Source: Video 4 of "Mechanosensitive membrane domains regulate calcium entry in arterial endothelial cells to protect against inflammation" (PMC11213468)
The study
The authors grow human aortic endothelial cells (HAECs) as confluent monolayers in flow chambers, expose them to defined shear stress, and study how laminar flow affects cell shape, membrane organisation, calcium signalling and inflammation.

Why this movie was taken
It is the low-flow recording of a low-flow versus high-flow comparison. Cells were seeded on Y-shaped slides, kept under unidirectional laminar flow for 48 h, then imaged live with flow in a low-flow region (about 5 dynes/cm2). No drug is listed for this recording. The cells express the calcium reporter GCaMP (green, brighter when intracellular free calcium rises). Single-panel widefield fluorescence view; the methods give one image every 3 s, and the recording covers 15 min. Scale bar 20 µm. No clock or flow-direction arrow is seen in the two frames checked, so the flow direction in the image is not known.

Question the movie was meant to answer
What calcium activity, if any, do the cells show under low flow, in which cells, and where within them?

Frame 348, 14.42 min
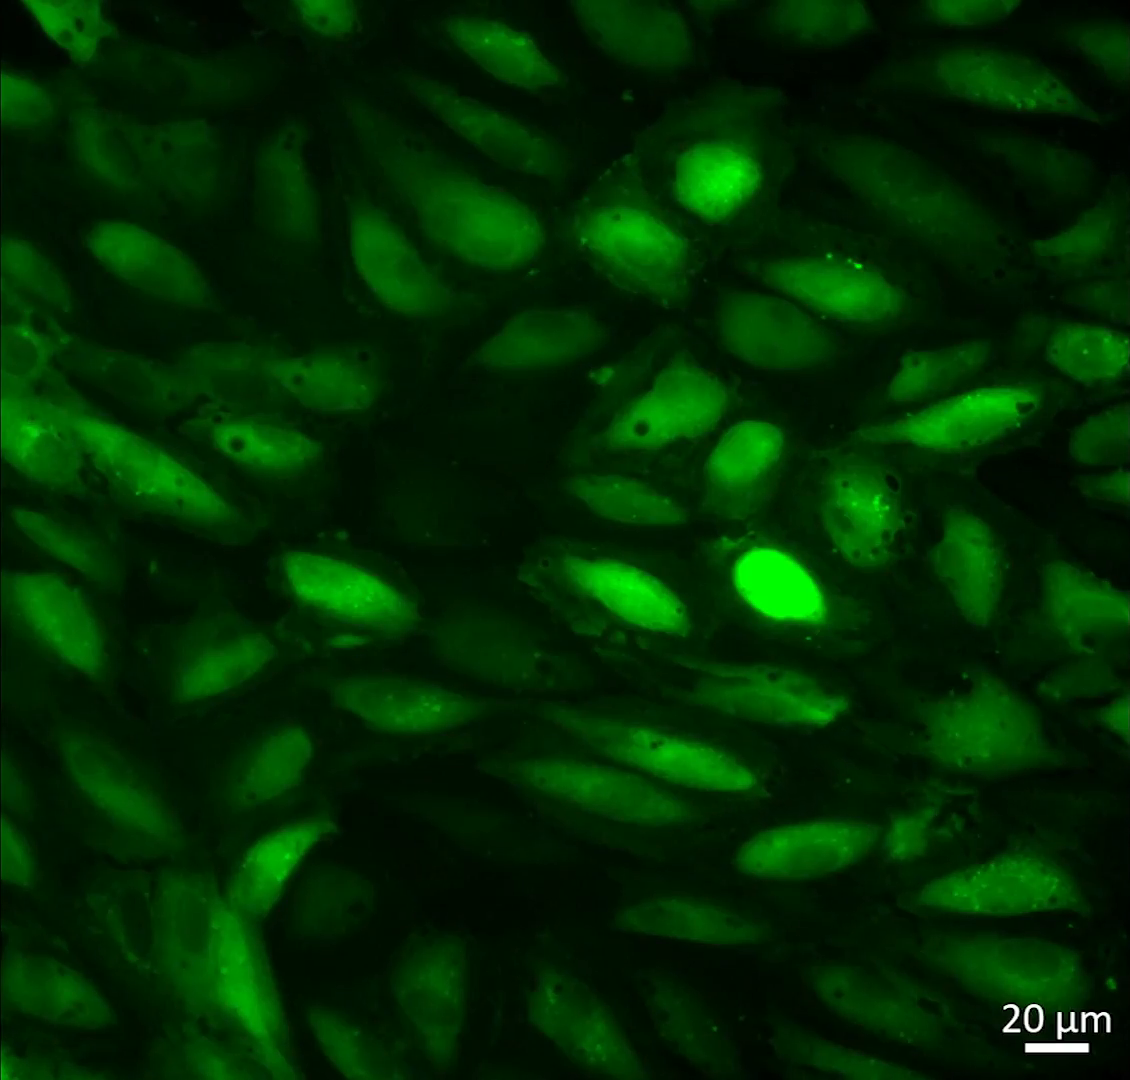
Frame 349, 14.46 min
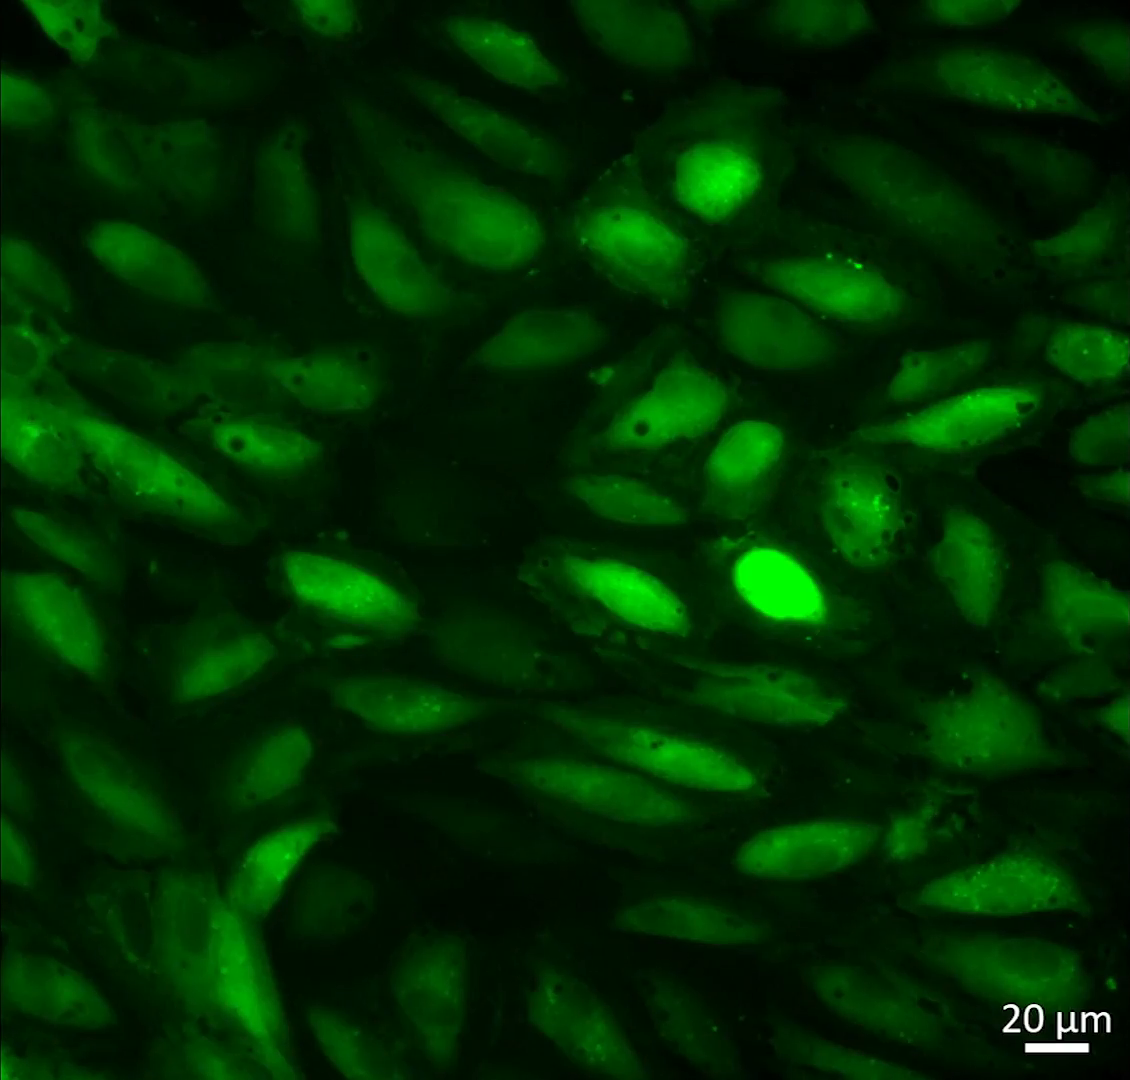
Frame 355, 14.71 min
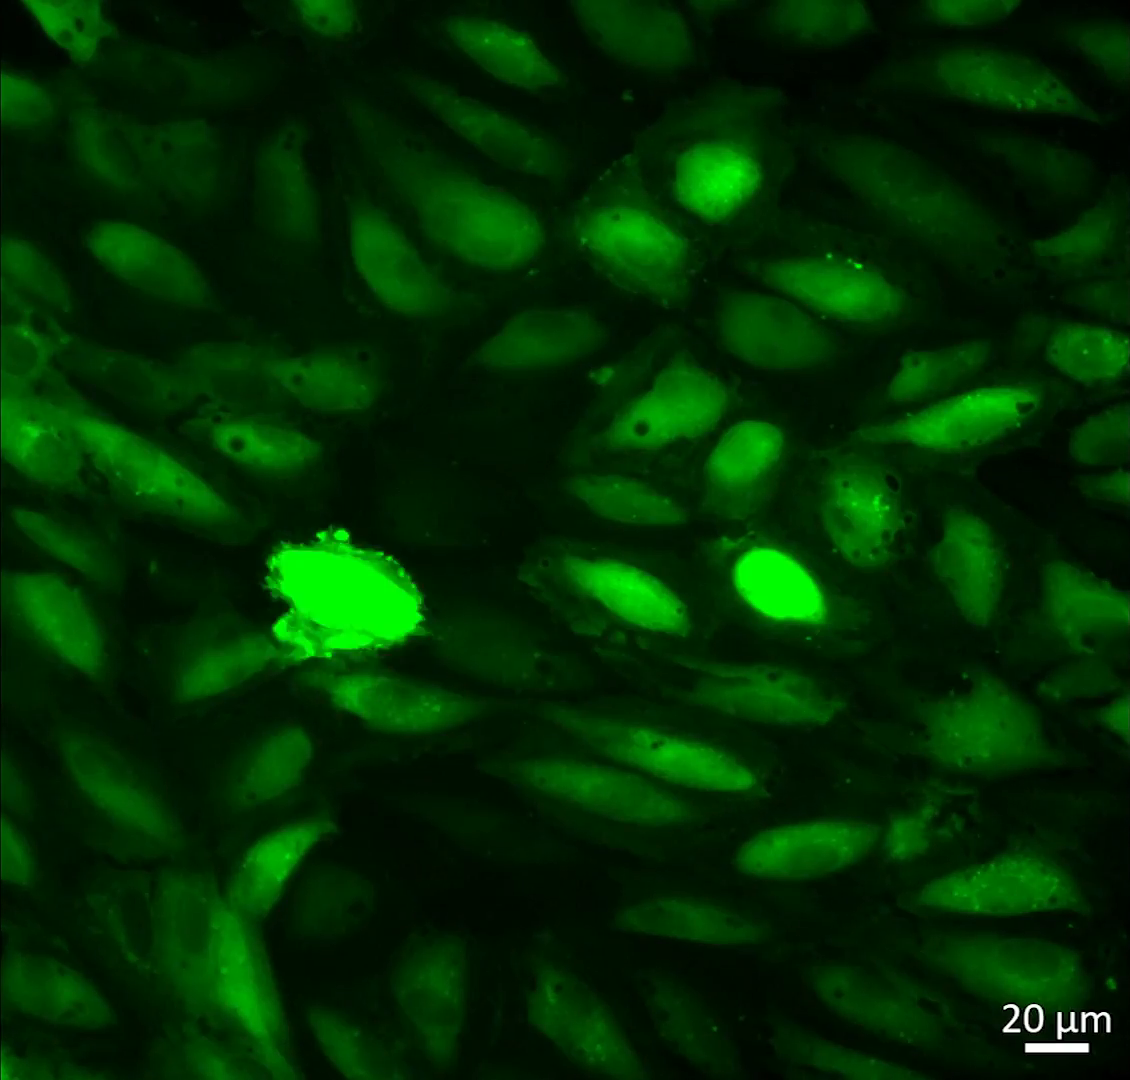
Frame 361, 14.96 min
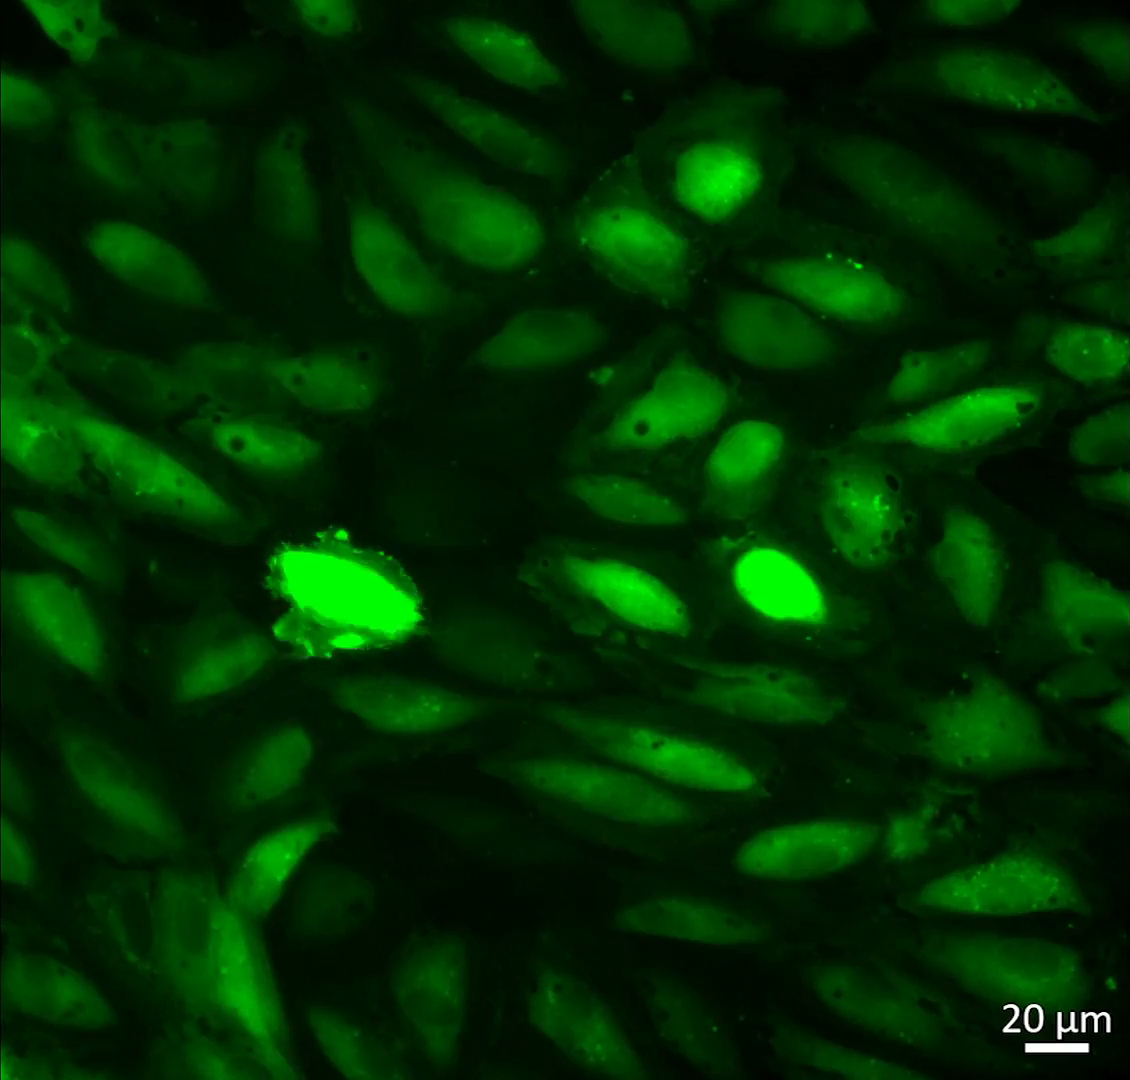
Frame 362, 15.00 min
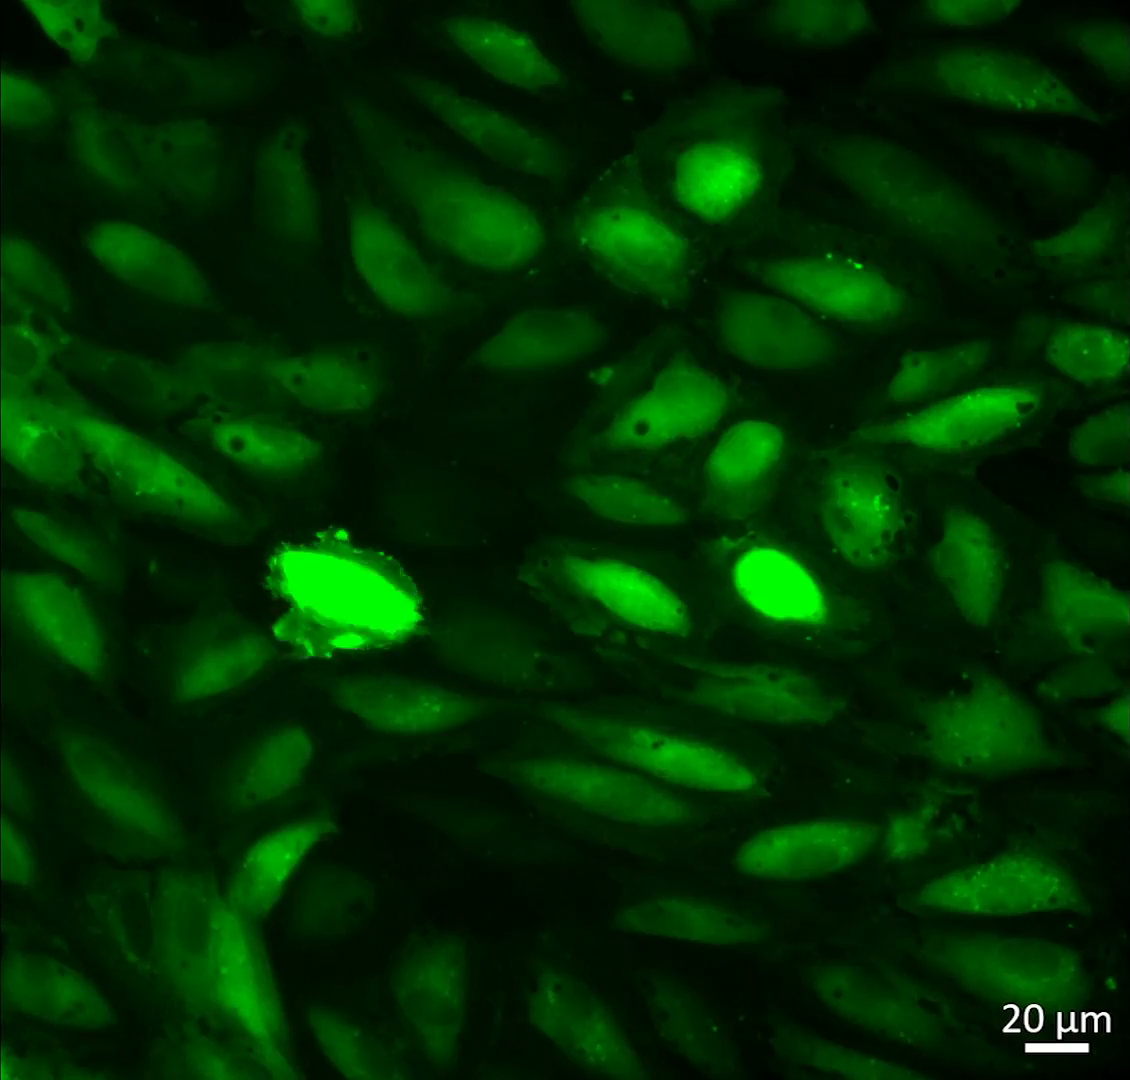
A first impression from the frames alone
One spindle cell goes from rest to whole-cell saturation in a monolayer that otherwise signals only locally. Seen: the cell is at its usual level in one image and saturated from body to margin about 15 s later, with little change in main outline. Its margin then loses about two-fifths of its rise, while the body stays saturated to the end. Every earlier event was confined to an end, margin or process. Inference: either a rare crossing of the threshold for regenerative ER release, or calcium entry through injured membrane. These mean opposite things for the study, physiological signalling or damage. Early dimming of the margin suits plasma-membrane extrusion but also a resealing tear.

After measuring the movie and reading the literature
One cell's calcium burst, one neighbour's brief response
In a weak-flow sheet of artery-lining cells, one cell brightened from body to edge between two images 15 seconds apart, one neighbour lit on its facing side for a single image, and the first cell's measurable edge was already dimming when the movie ended; whether this was signalling or injury cannot be told.

What cannot be settled comes first. No membrane dye, calcium-free medium, store or receptor block, or recording past 15 min exists for this event, so signalling and injury cannot be separated.

What is seen is one cell, once. Its signal is flat to frame 354; at frame 355 body, beaded margin and the adjoining sliver are all bright. Images change only about every sixth frame, so the real spacing is about 15 s and the event rests on two images. It is by far the largest change in the field, and the field does not brighten with it.

The first reader's clue, a margin that dims while the body stays saturated, is not evidence about biology. The body is clipped: 6,219 of 15,376 footprint pixels are still clipped at 361. Unclipped pixels rise 4.6-fold and fall to 3.0-fold, retaining 50-58% of the rise by side. Small regions range from about 40% at the bleb to 75% at the nearly clipped right margin, so the fall is broad but not shown to be uniform, and the body's course is unknown.

A second cell was missed. A patch of the neighbour immediately below, on the facing side, goes from 61 to 144 and back to 61 in one image. It is directional and vanishes while the burst cell is still bright, which argues against glare. An overlying process, chance, or a neighbour-first order remain possible. Flow runs left to right, so this lies across the flow.

I put a global transient at about 50% and membrane injury at about 38%. For a transient: the edge falls at once, the outline is stable, and prior shrinkage is ordinary; one weaker near-whole-cell event in Video 7 recovers. Against: extreme amplitude, no precursor, no filmed recovery, and the paper's usual events do not need stores. Laser-injured endothelium recruits about 50 cells, but a small wound might recruit one; IP3 signals also cross between touching cells.

None of 5 other movies shows a match, but only Video 5 is a like-for-like test, and it is high flow. Dependence on flow is untested.

The passages and Fig 3 that I read do not report it; the plotted Supplemental Fig 3 page was not opened. The sector-over-whole-cell index would probably hide a uniform burst (inference). Nearest opened work is PMC13738708. Only the setting is new, hence a low score.

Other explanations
1) Membrane tear or early death with calcium entry, about 38%. For: abrupt extreme rise, ruffled beaded margin, no precedent of this size, lit neighbour. Against: no dye or reporter loss seen, no shape change, shrinkage ordinary, and one responder where laser injury of endothelium engages about 50 cells; a small resealing wound remains open. 2) Calcium entry over the whole surface, TRPV4 or other, about 8%. For: 1 uM GSK101 gives activity throughout the cell. Against: no drug listed here. 3) Imaging artefact of the event itself, about 4%: against it, the change follows cell contours and the field does not change. The body-versus-margin contrast is explained by display clipping and needs no biology. For the neighbour patch: glare is unlikely because the patch is directional and vanishes while the cell stays clipped; a thin process of the burst cell lying over the neighbour is less likely, as 0% is retained there against 40-58%, but not excluded; a chance coincidence or a neighbour-first order cannot be excluded within 15 s. A small far rise in the same image (980,544: 44.6, 51.4, 43.7) shows that coincidences occur.

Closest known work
Nearest opened: PMC13738708 (only a 2,827-character record available): single-cell laser injury in endothelial monolayers gives a calcium wave to about 50 cells with a carbenoxolone-sensitive first ring. Same: one flooded cell with an adjacent response. Differs: deliberate injury, much wider spread. PMC12243451 (opened in passages): IP3 release in one endothelial cell drives calcium in touching neighbours of intact arteries. Differs: photolysis, tissue, regenerative wave. PMC11213468 (source, opened in passages): local downstream TRPV4-dependent events. PMC6409003 (not opened, abstract): wound-edge calcium wave in corneal endothelium. PMC5852506 (not opened, abstract): atheroprone flow enhances endothelial ATP-evoked calcium response. Left as new: only the setting, one undrugged low-flow HAEC with no deliberate injury and one partial neighbour response.

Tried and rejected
Glare as the neighbour's source: rejected. Retraction as a sign of a sick cell: 8% loss, not unusual here. Body persistence versus margin extrusion: rejected as evidence, since clipping explains it. Change at frame 301: compression texture. Small simultaneous rise at (980,544): kept as a coincidence warning. Percentile-based counts in Videos 6 and 7 polluted by drawn outline, field shift and hourly jumps, not used. My earlier wording that the cell falls 'uniformly' and 'everywhere' is withdrawn: 40% of the footprint is clipped and small ROIs differ. Literature search on calcium before extrusion gave no close match.

